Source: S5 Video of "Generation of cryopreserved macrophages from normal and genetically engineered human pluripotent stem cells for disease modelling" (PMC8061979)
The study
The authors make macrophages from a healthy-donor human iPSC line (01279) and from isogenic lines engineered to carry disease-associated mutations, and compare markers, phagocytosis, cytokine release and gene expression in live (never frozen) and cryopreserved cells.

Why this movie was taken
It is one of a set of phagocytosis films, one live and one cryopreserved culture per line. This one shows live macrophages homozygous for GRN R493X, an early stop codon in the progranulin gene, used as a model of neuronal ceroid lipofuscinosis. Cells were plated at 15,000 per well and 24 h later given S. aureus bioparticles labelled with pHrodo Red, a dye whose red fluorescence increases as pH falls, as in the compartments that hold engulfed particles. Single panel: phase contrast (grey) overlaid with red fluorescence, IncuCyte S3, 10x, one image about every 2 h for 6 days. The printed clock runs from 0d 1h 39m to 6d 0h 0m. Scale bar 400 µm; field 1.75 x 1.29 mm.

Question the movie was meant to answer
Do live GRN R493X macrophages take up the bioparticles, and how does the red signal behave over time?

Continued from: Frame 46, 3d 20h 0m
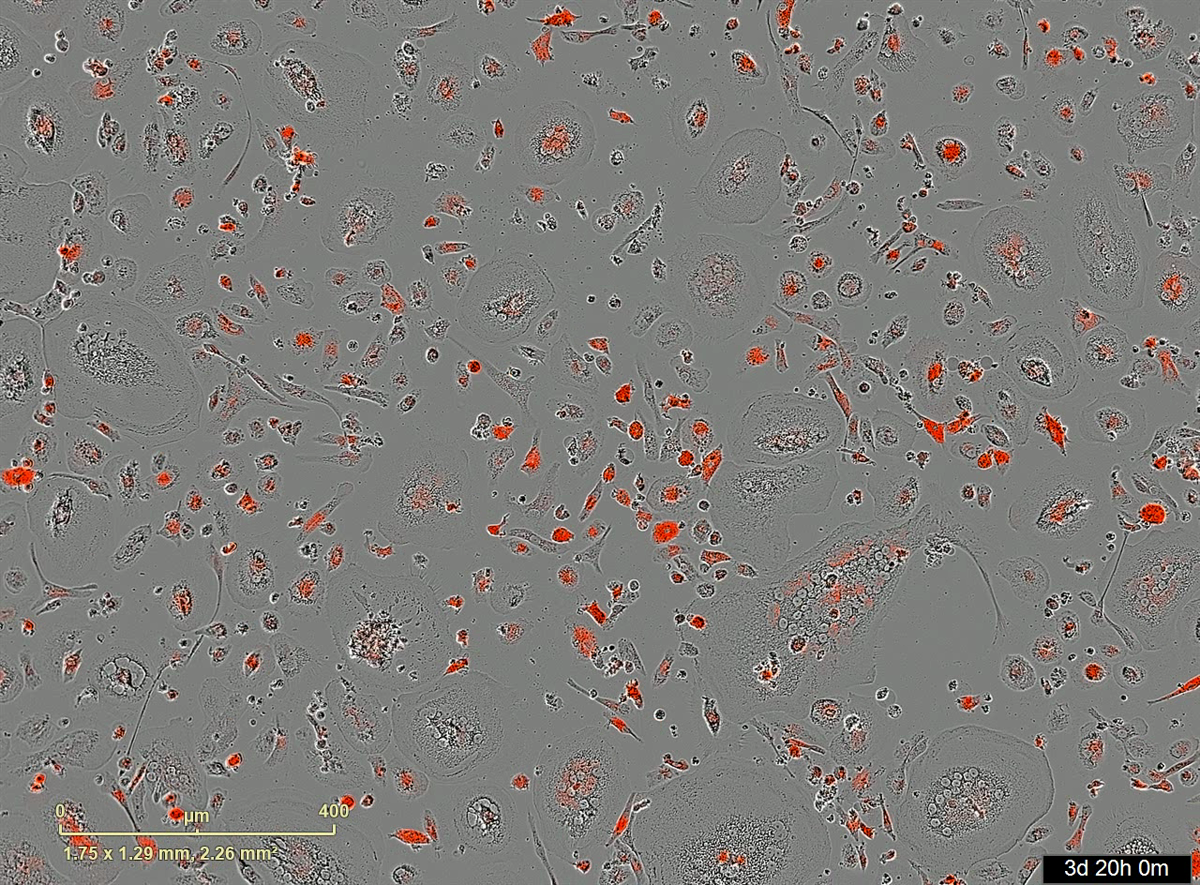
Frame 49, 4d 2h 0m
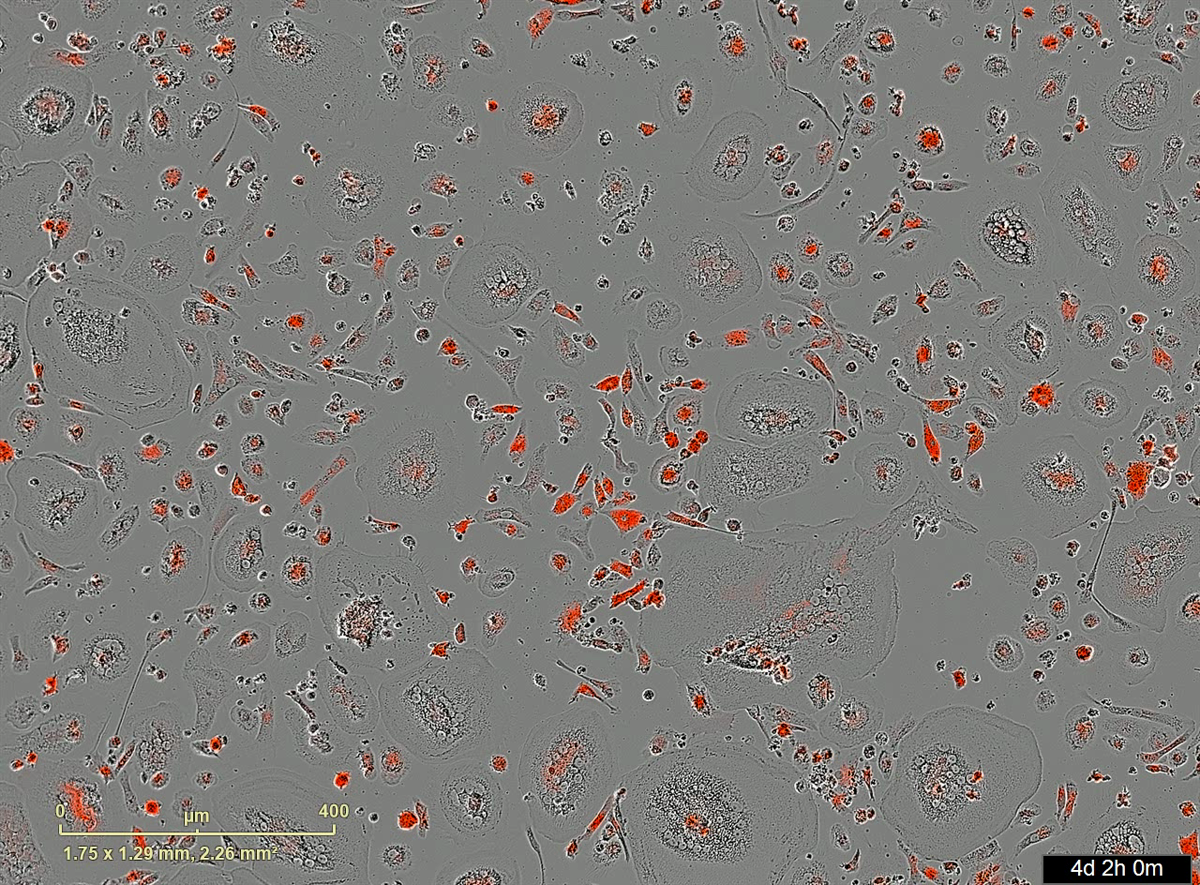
The giant cell changes from a contracted band into a broadly spread cell. Between 92 and 98 h thin sheets advance on both sides, first to one side and then strongly to the other, probably by actin polymerisation at new adhesions. Its vacuole field shrinks to a narrow diagonal strip, and pHrodo becomes sparse and faint. Thinning and dispersal explain part of this, but signal summed over the whole cell drops by about 30% in six hours and to about a third of its day-two level, so dye loss or rising pH probably contributes. Compact bodies, some pHrodo-positive, collect along the strip's lower end; whether they lie inside or on top remains unclear.

The curved strand beside it draws in to a short patch still joined to the giant cell's upper corner, so it was under tension.

Vacuoles again change in opposite directions: a large cell at upper right gains prominent ones within two to four hours as its signal thins, while the one at lower right loses distinctness. The signal-poor neighbour pulls in its lower sheet without gaining visible cargo. Many small cells stay bright at 98 h, although the population as a whole is nearly 40% below its peak.

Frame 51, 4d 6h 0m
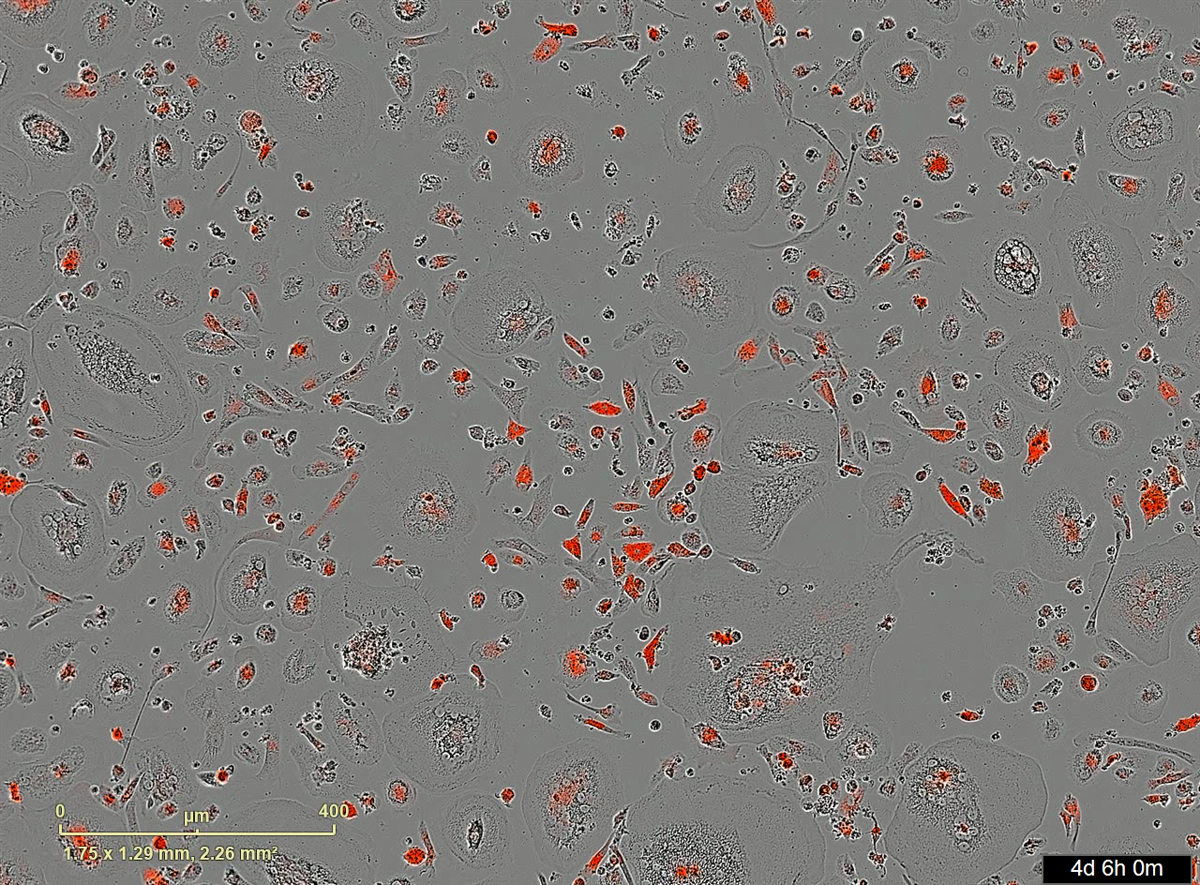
The giant cell draws its vacuoles and remaining acidic cargo together while its thin sheets stay spread. By 102 h the narrow strip of 98 h has become a broad oval core near the lower margin, and pHrodo is stronger there, with only faint signal toward the far side. The gain sits mainly in compact bright bodies over the core, which may be inside or on top; signal elsewhere in the cell does not recover. Dispersal therefore cannot be the main reason for the earlier fading, and digestion, dye loss or a rise in pH becomes more likely. A small loaded cell or cluster appears to move from the margin onto the thin cytoplasm, so crawling over or early engulfment are both possible. The signal-poor neighbour's core narrows to a wedge without visible cargo gain.

The vacuolated cell at upper right now holds fewer, larger vacuoles, which favours fusion, probably with fluid influx. In contrast, the large cell below and left of the giant cell condenses its core within two hours of showing distinct vacuoles. Many small cells stay bright and keep changing shape.

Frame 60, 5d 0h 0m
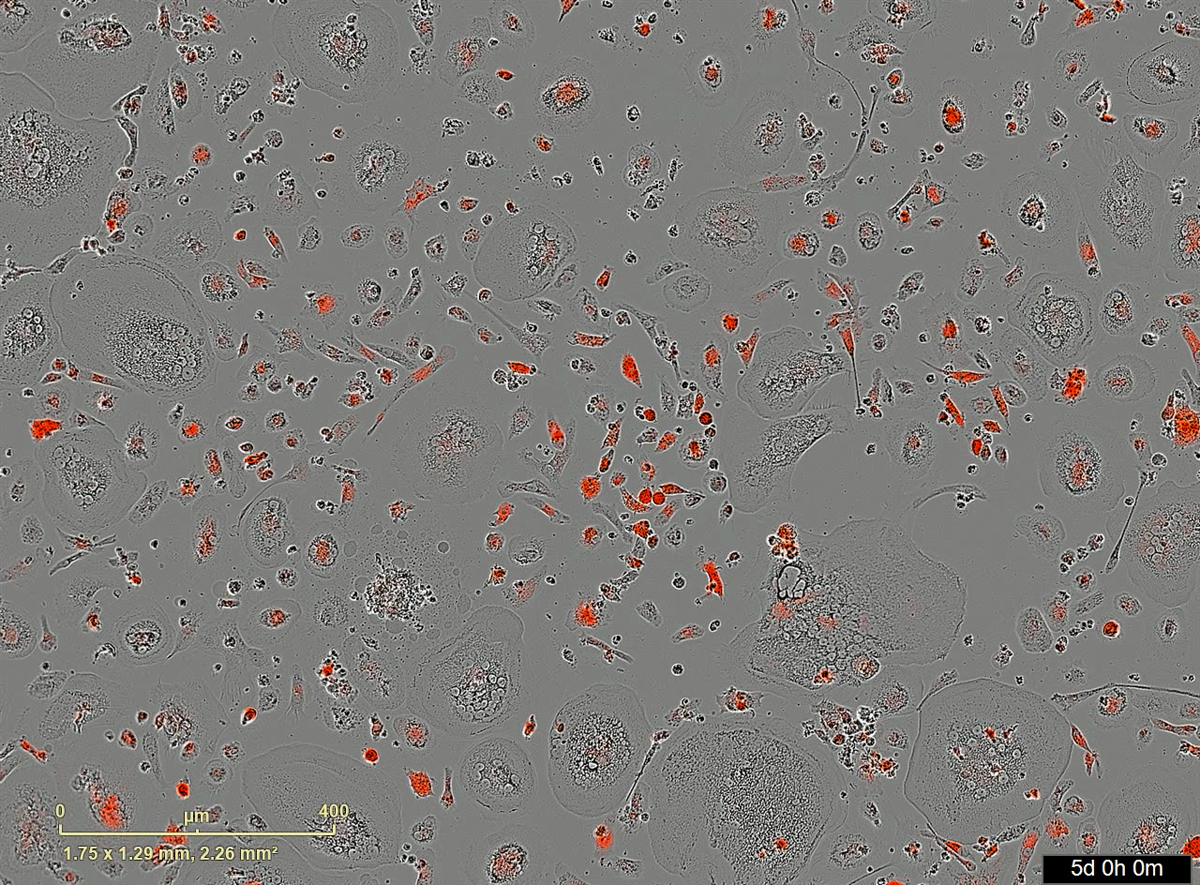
The macrophages go on losing pHrodo signal, which by 120 h is about half its 16 h peak. The decline is shared: large cells dim further, and intensely loaded small cells become fewer, although those that remain are as bright as before. Over 18 h, signal nearly disappears from the large cell just above the signal-poor neighbour and thins in a vacuolated cell below and left of the giant one. Digestion with dye loss, dilution among swelling vacuoles, rising pH, or death and departure of loaded cells could explain this.

The giant cell regroups, then spreads a sheet sideways. Compact bright bodies gather over its core by 110 h, then move to its upper margin by 118 h, favouring cells on top for most of them. By 120 h a large, lobed clear vacuole has appeared there, probably through vacuole fusion or macropinosome swelling.

The upper-right cell's very large vacuoles are lost by about 110 h, so even that fusion-like state is reversible. The granular clump below and left of centre has lost nearly all its signal, its thin sheet becomes indistinct and pale round vesicles appear at 120 h, suggesting blebbing and possible death.

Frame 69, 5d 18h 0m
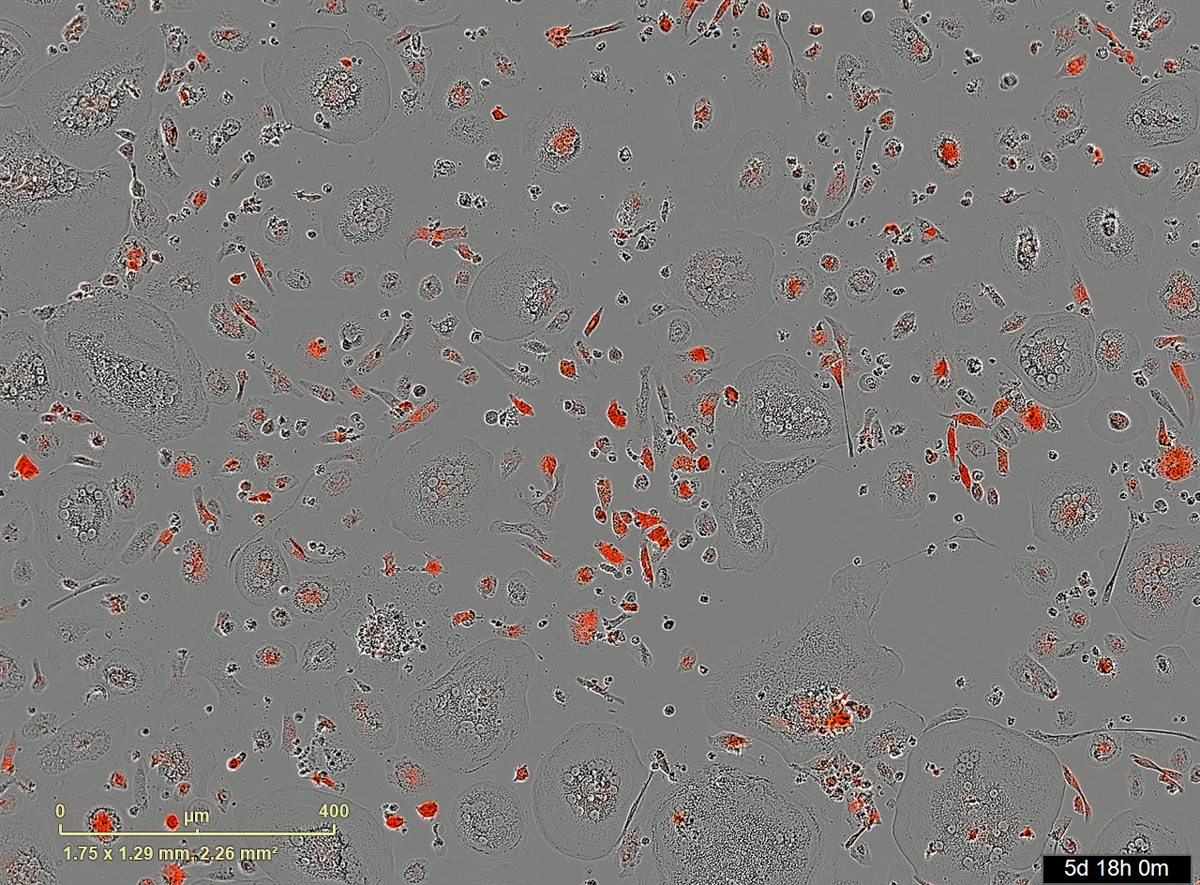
Small loaded macrophages remain mobile on day six, and one may carry its acidic cargo into the giant cell. This elongated, brightly pHrodo-positive cell starts beside the giant cell, extends toward it by 126 h, reaches its margin by 130 h, and becomes a compact bright body over the core by 132-134 h. By 138 h the intense signal lies in a mass travelling with the core. Engulfment or fusion would deliver cargo; riding on top would not, and overlap cannot exclude it.

The earlier compact bodies also leave the upper margin and rejoin the core as it gathers, then relocates downward. Their common movement weakens my inference that most simply lay on top. The sheet retracts to a narrow upper process, with a thin thread running toward the curved strand, supporting a tether. The large lobed vacuole is gone by 122 h, leaving rows of smaller ones, which suggests fission; single clear vacuoles reappear at 124-126 h, and a dark curved rim borders the compact bodies at 136 h, perhaps the edge of a large vacuole.

The signal-poor neighbour bends into a hook without visible gain. The granular clump stays compact and nearly signal-free, compatible with death but not proof. Population signal holds at about half its peak, so the earlier decline has nearly stopped.

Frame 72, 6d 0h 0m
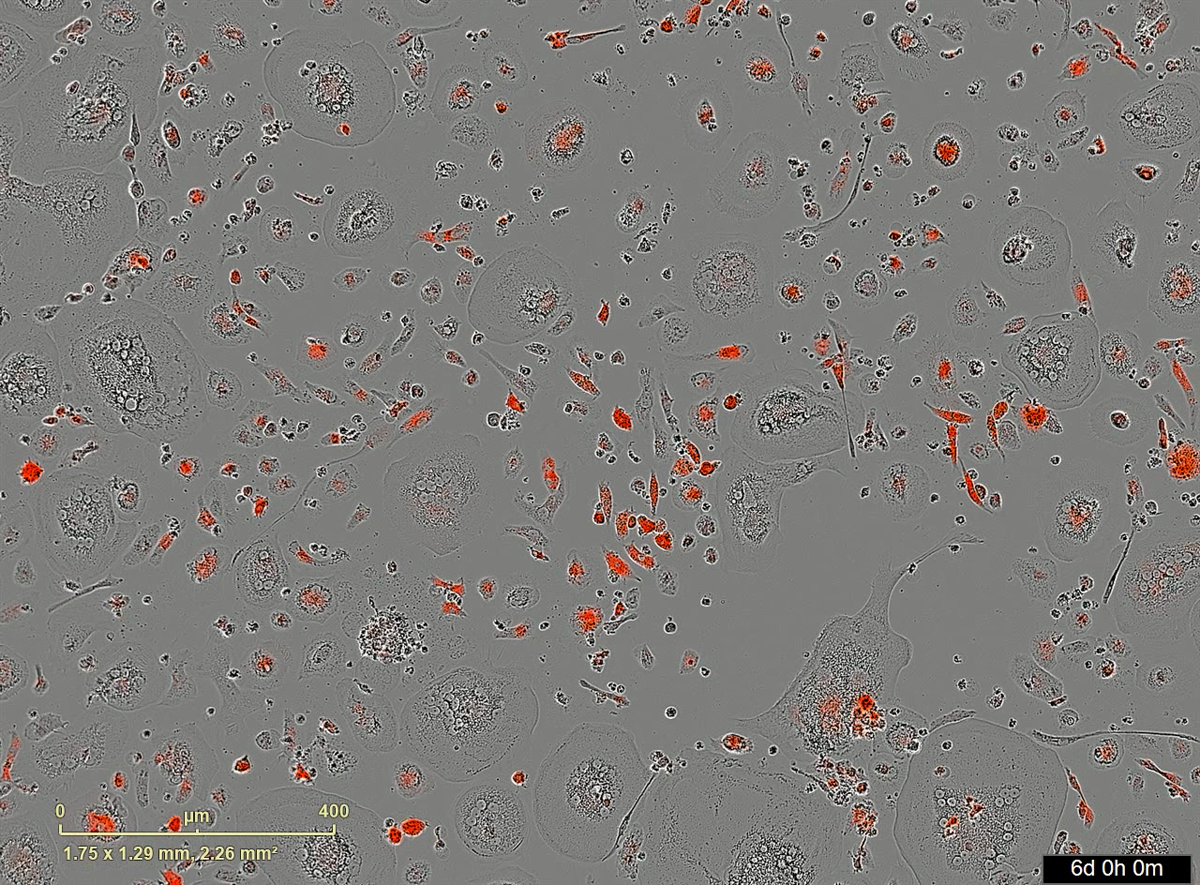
Many macrophages end the film motile and still holding acidic cargo. The giant cell contracts to a narrow wedge by 142 h, then widens, while its upper process thickens and joins the curved strand, which still serves as an anchor. pHrodo signal separates into granules dispersed through the core and compact bright bodies at one margin. Dispersal fits phagolysosome transport, possibly of newly delivered cargo, but the compact bodies could still be cells on top.

In the large cell at the top left, a small bright body travels around the vacuolated core, probably a loaded cell crawling over it. The left-side large cell's core broadens and regains distinct vacuoles; the signal-poor neighbour respreads without gaining visible cargo.

These GRN R493X macrophages thus take up and acidify particles early, reach their highest load at about 16 h, lose about half of it between days two and five, and keep the rest to day six, with somewhat over half of it in compact, intensely bright cells. Whether the loss reflects digestion, rising pH or loss of loaded cells, and whether it is normal, needs a density-matched isogenic control.

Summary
Macrophages wrap bacteria in membrane, seal them into phagosomes and acidify these with proton pumps and lysosomal fusion; pHrodo reports that acidity, not digestion. By 1 h 39 min many R493X cells already held acidic cargo. Population signal then rose about 1.6-fold to a peak near 16 h, stayed within about 10% of it to 54 h, fell to half by 120 h and changed little after that. Meanwhile cells rearranged their loads: the giant cell's pHrodo patches formed arcs at 28 h, filled a compacted core by 54 h and scattered among vacuoles at 88-92 h. This probably reflects two-way microtubule transport coupled to adhesion and actomyosin contraction. From about 76 h its total signal fell steeply, and regathering at 102 h did not restore it. Vacuoles came and went with cell shape. A granular clump that absorbed a large cell's signal by 42 h had lost nearly all of it by 106-118 h. One small loaded cell merged with or climbed onto the giant cell at about 126-134 h. At 144 h many cells were still motile and loaded.

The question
Yes, live R493X macrophages take up the particles: granular signal lies in cell bodies at 1 h 39 min while most specks outside are dark, and it moves with the cells. The time course is early rise, peak near 16 h, plateau, and a halving between days two and five, with persistence to day six. Cryopreserved R493X cells filmed the same way also fall to about half. The parental 01279 film instead climbs about sixfold over two days and stays near that level, but that culture becomes much denser and clumped, so totals cannot be compared per cell. The movies show one field each. They cannot separate digestion from dye loss, rising pH or loss of loaded cells, nor show normal rate or capacity; those need density-matched isogenic controls, an uptake-blocked control and a degradation assay.

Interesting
The load halves, and not only in large cells. Intensely bright small cells become about half as numerous by day six, though those remaining are as bright; dimmer, spread-out signal falls by about 60%. The decline is certain, its cause unknown: digestion, neutralisation or death of loaded cells. Track single cells with pHrodo plus a pH-insensitive particle label, a death marker and a protease-activated probe such as DQ-BSA.

Large vacuoles appear and disappear within hours, as in the upper-right cell at 94-110 h. This suggests reversible endosome or macropinosome fusion and fission rather than steady storage. Reversibility is well supported, identity is not. Use dextran, LAMP1 and lipid dyes, inhibit PIKfyve, and compare with control and progranulin-rescued cells.

The giant cell may acquire cargo by taking in a loaded cell at 126-134 h, while its signal-poor neighbour shows no visible gain despite long contact. Engulfment or fusion is plausible, but overlap remains possible, so confidence is low. Mix cells with two membrane and nuclear labels and image confocally: shared cytoplasm would mean fusion, an enclosed cell engulfment.

